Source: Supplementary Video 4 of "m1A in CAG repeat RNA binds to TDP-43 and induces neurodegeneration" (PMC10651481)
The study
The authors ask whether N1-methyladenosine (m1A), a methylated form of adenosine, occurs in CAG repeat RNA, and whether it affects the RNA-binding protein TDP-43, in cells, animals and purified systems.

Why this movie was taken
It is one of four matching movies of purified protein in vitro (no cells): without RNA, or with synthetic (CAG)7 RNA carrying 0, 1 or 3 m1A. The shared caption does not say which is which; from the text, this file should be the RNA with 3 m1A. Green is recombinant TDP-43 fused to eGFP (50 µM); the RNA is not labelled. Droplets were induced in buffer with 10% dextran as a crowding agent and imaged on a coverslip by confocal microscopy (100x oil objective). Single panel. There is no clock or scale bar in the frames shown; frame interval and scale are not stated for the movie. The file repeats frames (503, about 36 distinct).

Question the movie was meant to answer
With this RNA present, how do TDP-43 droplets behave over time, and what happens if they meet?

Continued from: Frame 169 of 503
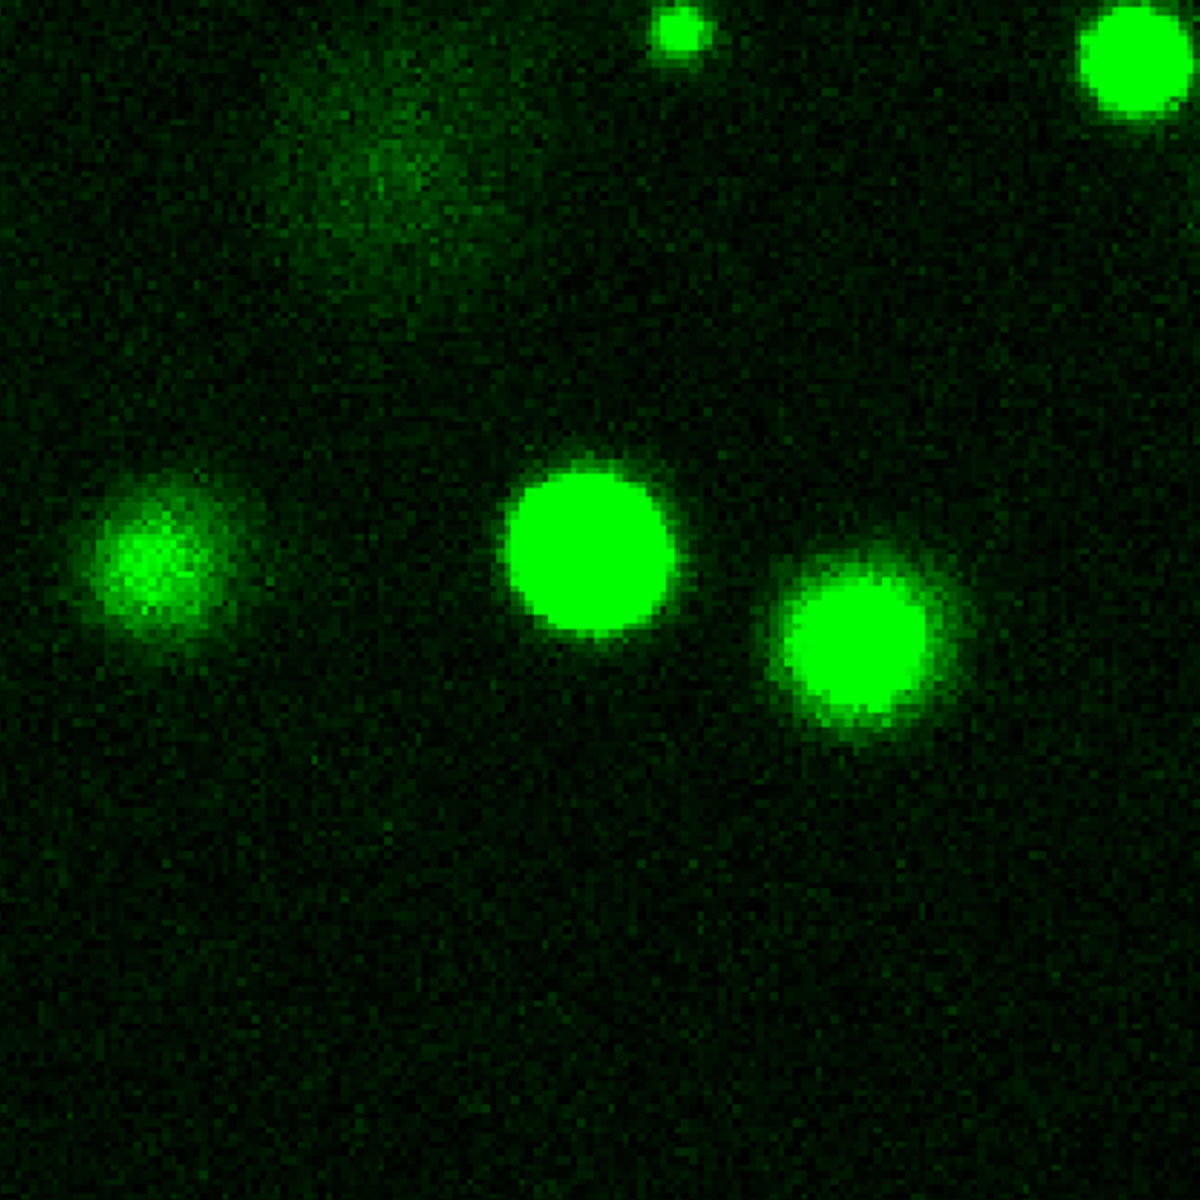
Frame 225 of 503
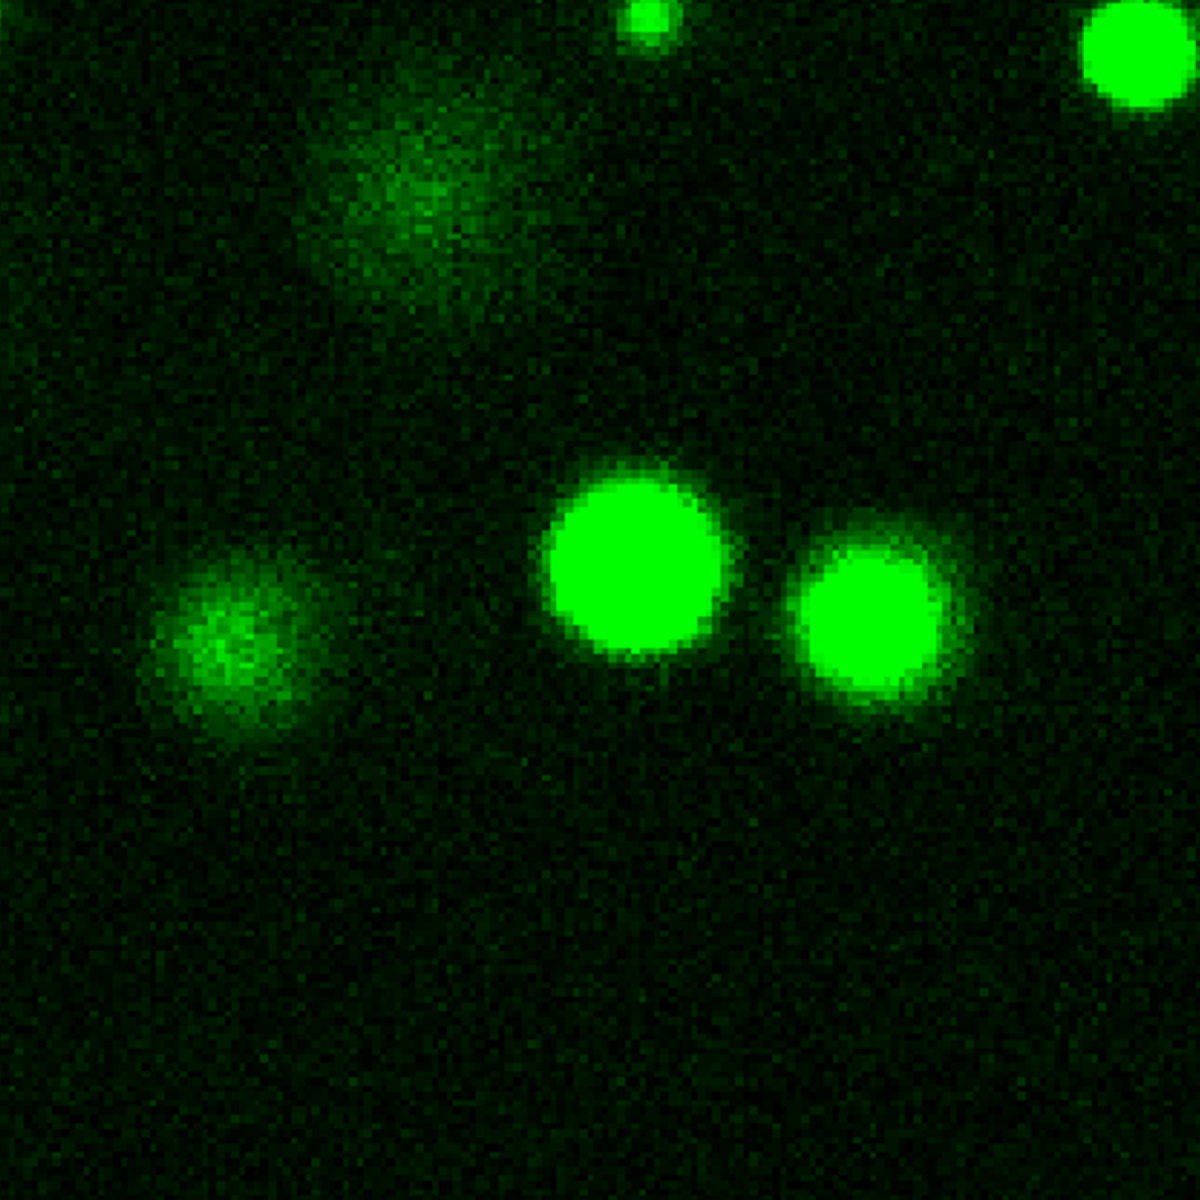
The central TDP-43-eGFP droplets have come closer than before but have not touched. The gap narrows from about 0.7 to a little under half a droplet diameter, then levels off, with no bridge or bulge between them. The right droplet initially moves back toward its partner, then the left one follows as both are carried along, so their unequal drift closes the gap. This still fits diffusion in uneven flow. An attraction across the remaining dilute phase is not needed, and the late plateau argues against a steady pull.

The right droplet keeps its soft rim beside a crisp neighbour, so the two probably still sit at different depths, and could pass over one another instead of colliding. The left one's slightly broader outline is probably also a change of depth, though slight growth cannot be excluded. Its brief tilted elongation comes and goes without contact, so it is probably motion during the scan.

The left-edge droplet travels well over half a diameter toward the pair, sharpening at first and then dimming below its starting brightness, again consistent with changing focus. Fluidity remains untested.

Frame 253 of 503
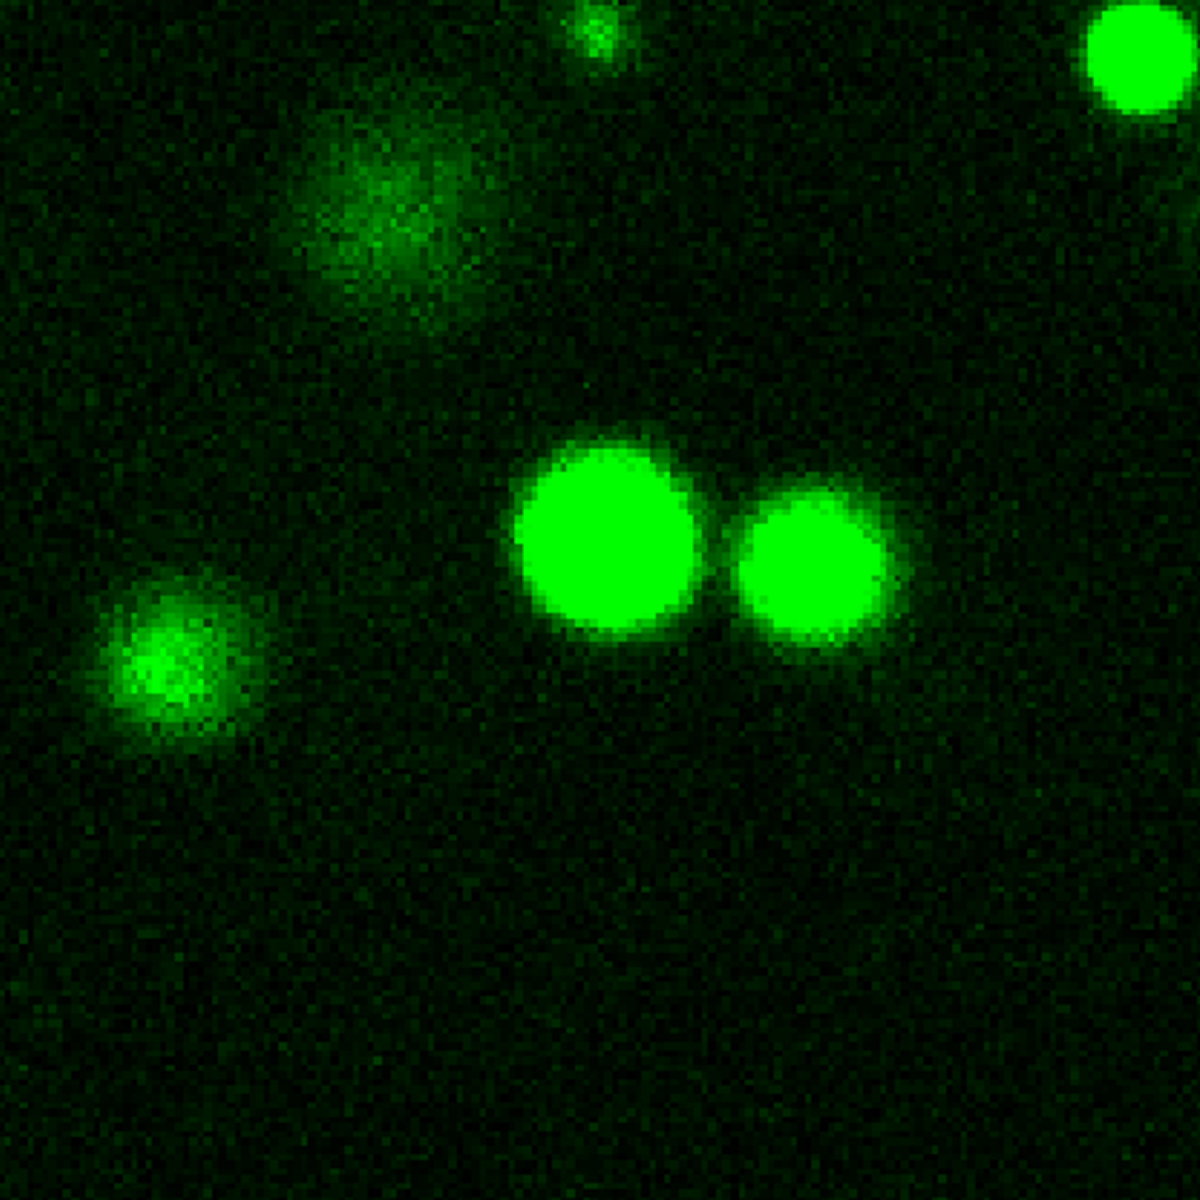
The central TDP-43-eGFP droplets are now at their closest so far but still separate, as the gap shrinks through the interval from about two-fifths to one-fifth of a droplet diameter. Both travel the same way, but the right droplet goes about twice as far and so gains on its partner. Shared flow plus Brownian motion still explains this. Direct protein contacts and dextran-driven depletion attraction typically act over nanometres, so they are unlikely to pull across a gap the microscope can resolve. The faint light between the rims is probably overlapping blur rather than a protein bridge, because neither droplet bulges toward the other.

The right droplet's halo is more even and slightly tighter, so it may be nearing its partner's depth, making collision more plausible than passing over. The left-edge droplet moves away from the pair and brightens again, consistent with refocusing. The upper-right droplet barely moves, so stage drift cannot explain these shifts. Fluidity remains untested.

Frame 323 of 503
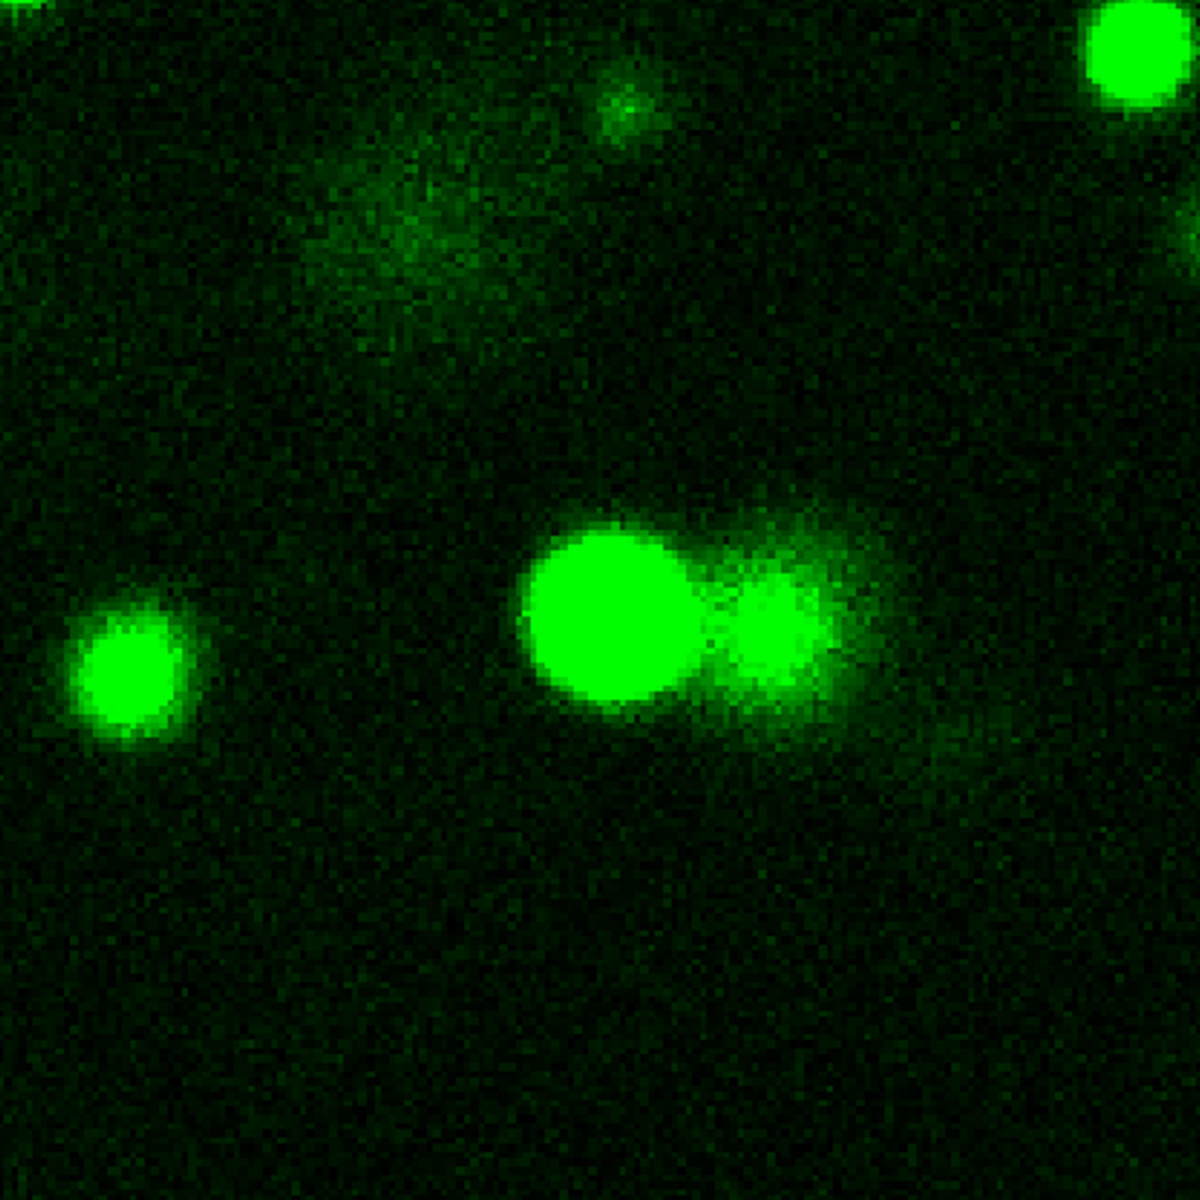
The central TDP-43-eGFP droplets have now met in projection but have not fused. The gap first holds or reopens slightly, then closes abruptly. The right droplet blurs and shrinks to a dim core as its edge overlaps its partner's, so it is probably leaving the focal plane and sliding partly over or under its neighbour. That weakens my earlier suggestion that the two were reaching the same depth.

Contact is possible. Their centres settle at slightly less than one droplet diameter apart and stay near there as the pair drifts together, as two touching spheres tilted in depth would. Close passage at different depths also fits. The left droplet's slight bulge toward its partner is probably their blurred light adding up, since it fades again and the droplet stays round without enlarging. If they are touching, coalescence is delayed by a trapped film of dilute phase or a stiff, gel-like interior; if not, fluidity remains untested.

The left-edge droplet sharpens meanwhile, so the whole focal plane has not simply slipped.

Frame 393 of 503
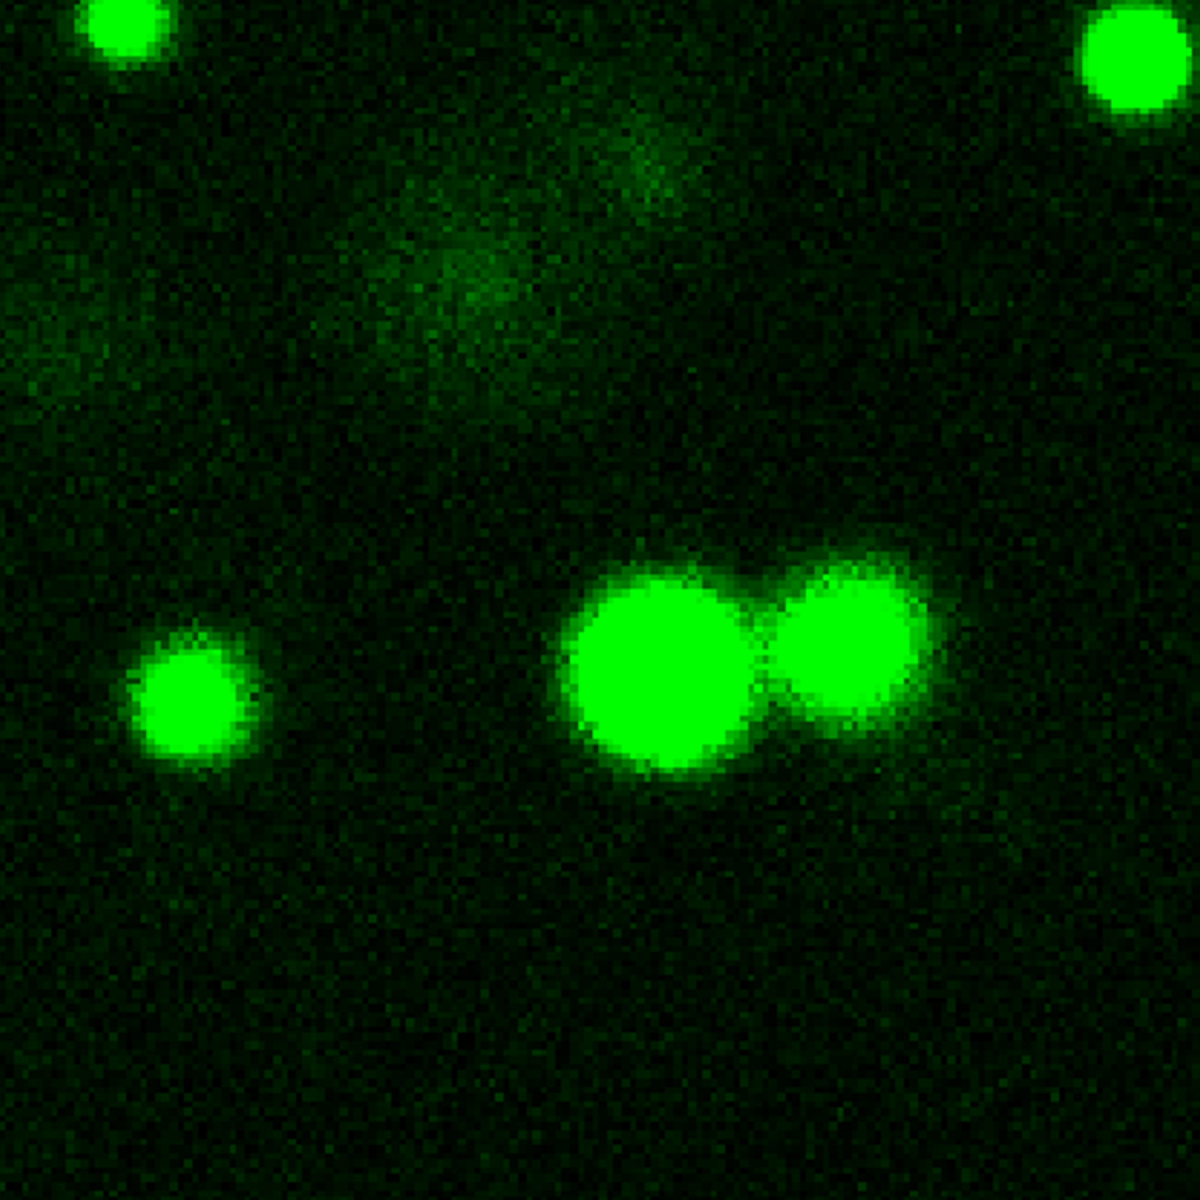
The central TDP-43-eGFP droplets stay paired side by side without coalescing, which makes real contact likelier but not certain. The right droplet first dims further out of focus, then returns sharply, and the two end as rounded bodies with a narrow, dimmer cleft between them. Their centres spread apart slightly as the right droplet refocuses, and the line joining them turns. Two touching spheres rolling around each other would do this, though a close passage at different depths followed by a sideways shift also could.

Just before the end, a bright saturated bridge briefly joins them. It was probably overlapping light rather than a liquid neck, because surface tension should widen a true neck instead of letting it reopen into a cleft.

If they are touching, fusion is resisted, probably by a gel-like interior or a trapped film of dilute phase. The left droplet's slightly larger outline probably reflects depth; its partner persists, so it has not absorbed it.

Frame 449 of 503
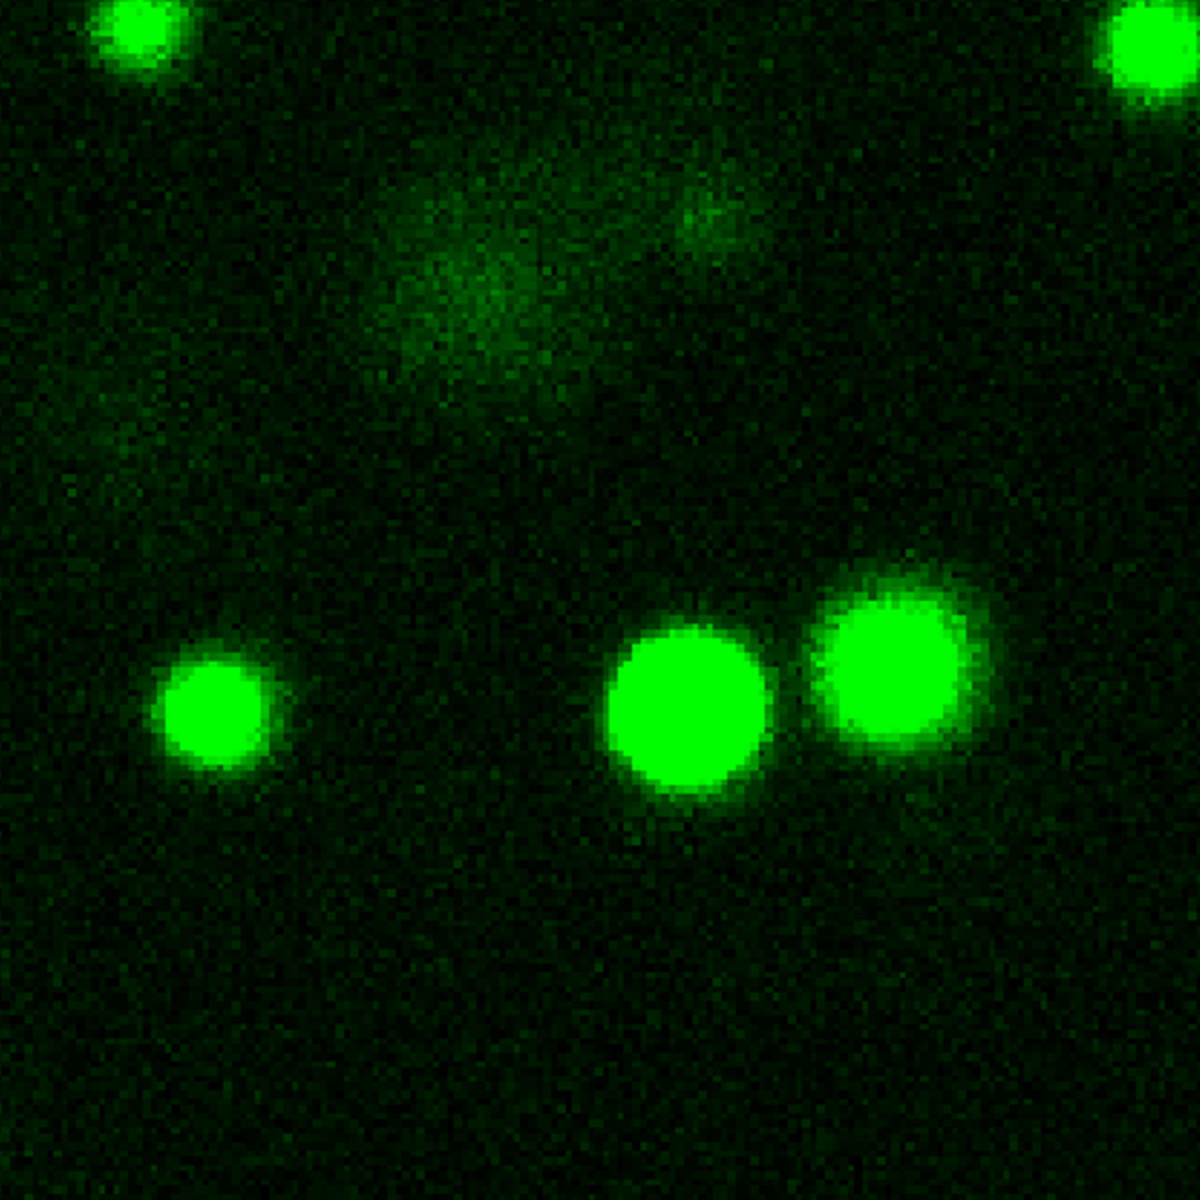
The central TDP-43-eGFP droplets have come apart as two whole droplets, so their close encounter did not lead to coalescence. Their rims end about a quarter to a third of a diameter apart, partly because the centres separate and partly because the left droplet's outline shrinks. The earlier bright bridge was therefore most likely overlapping light, since surface tension would pull a real liquid neck together rather than split it. The two have not crossed over: the right droplet has stayed on the same side of its partner, with their outlines overlapping only slightly. Either they came close at different depths, or they touched briefly without breaking the film of dilute phase. Gel-like droplets could also touch and part, so separation rules out lasting adhesion but not a gel-like interior.

The left droplet's outline shrinks back to roughly its former size while its neighbour persists. Its earlier enlargement was thus probably depth and added blur, not protein uptake. Shared drift with unequal Brownian steps explains the separation, and whether these droplets are fluid remains unresolved.

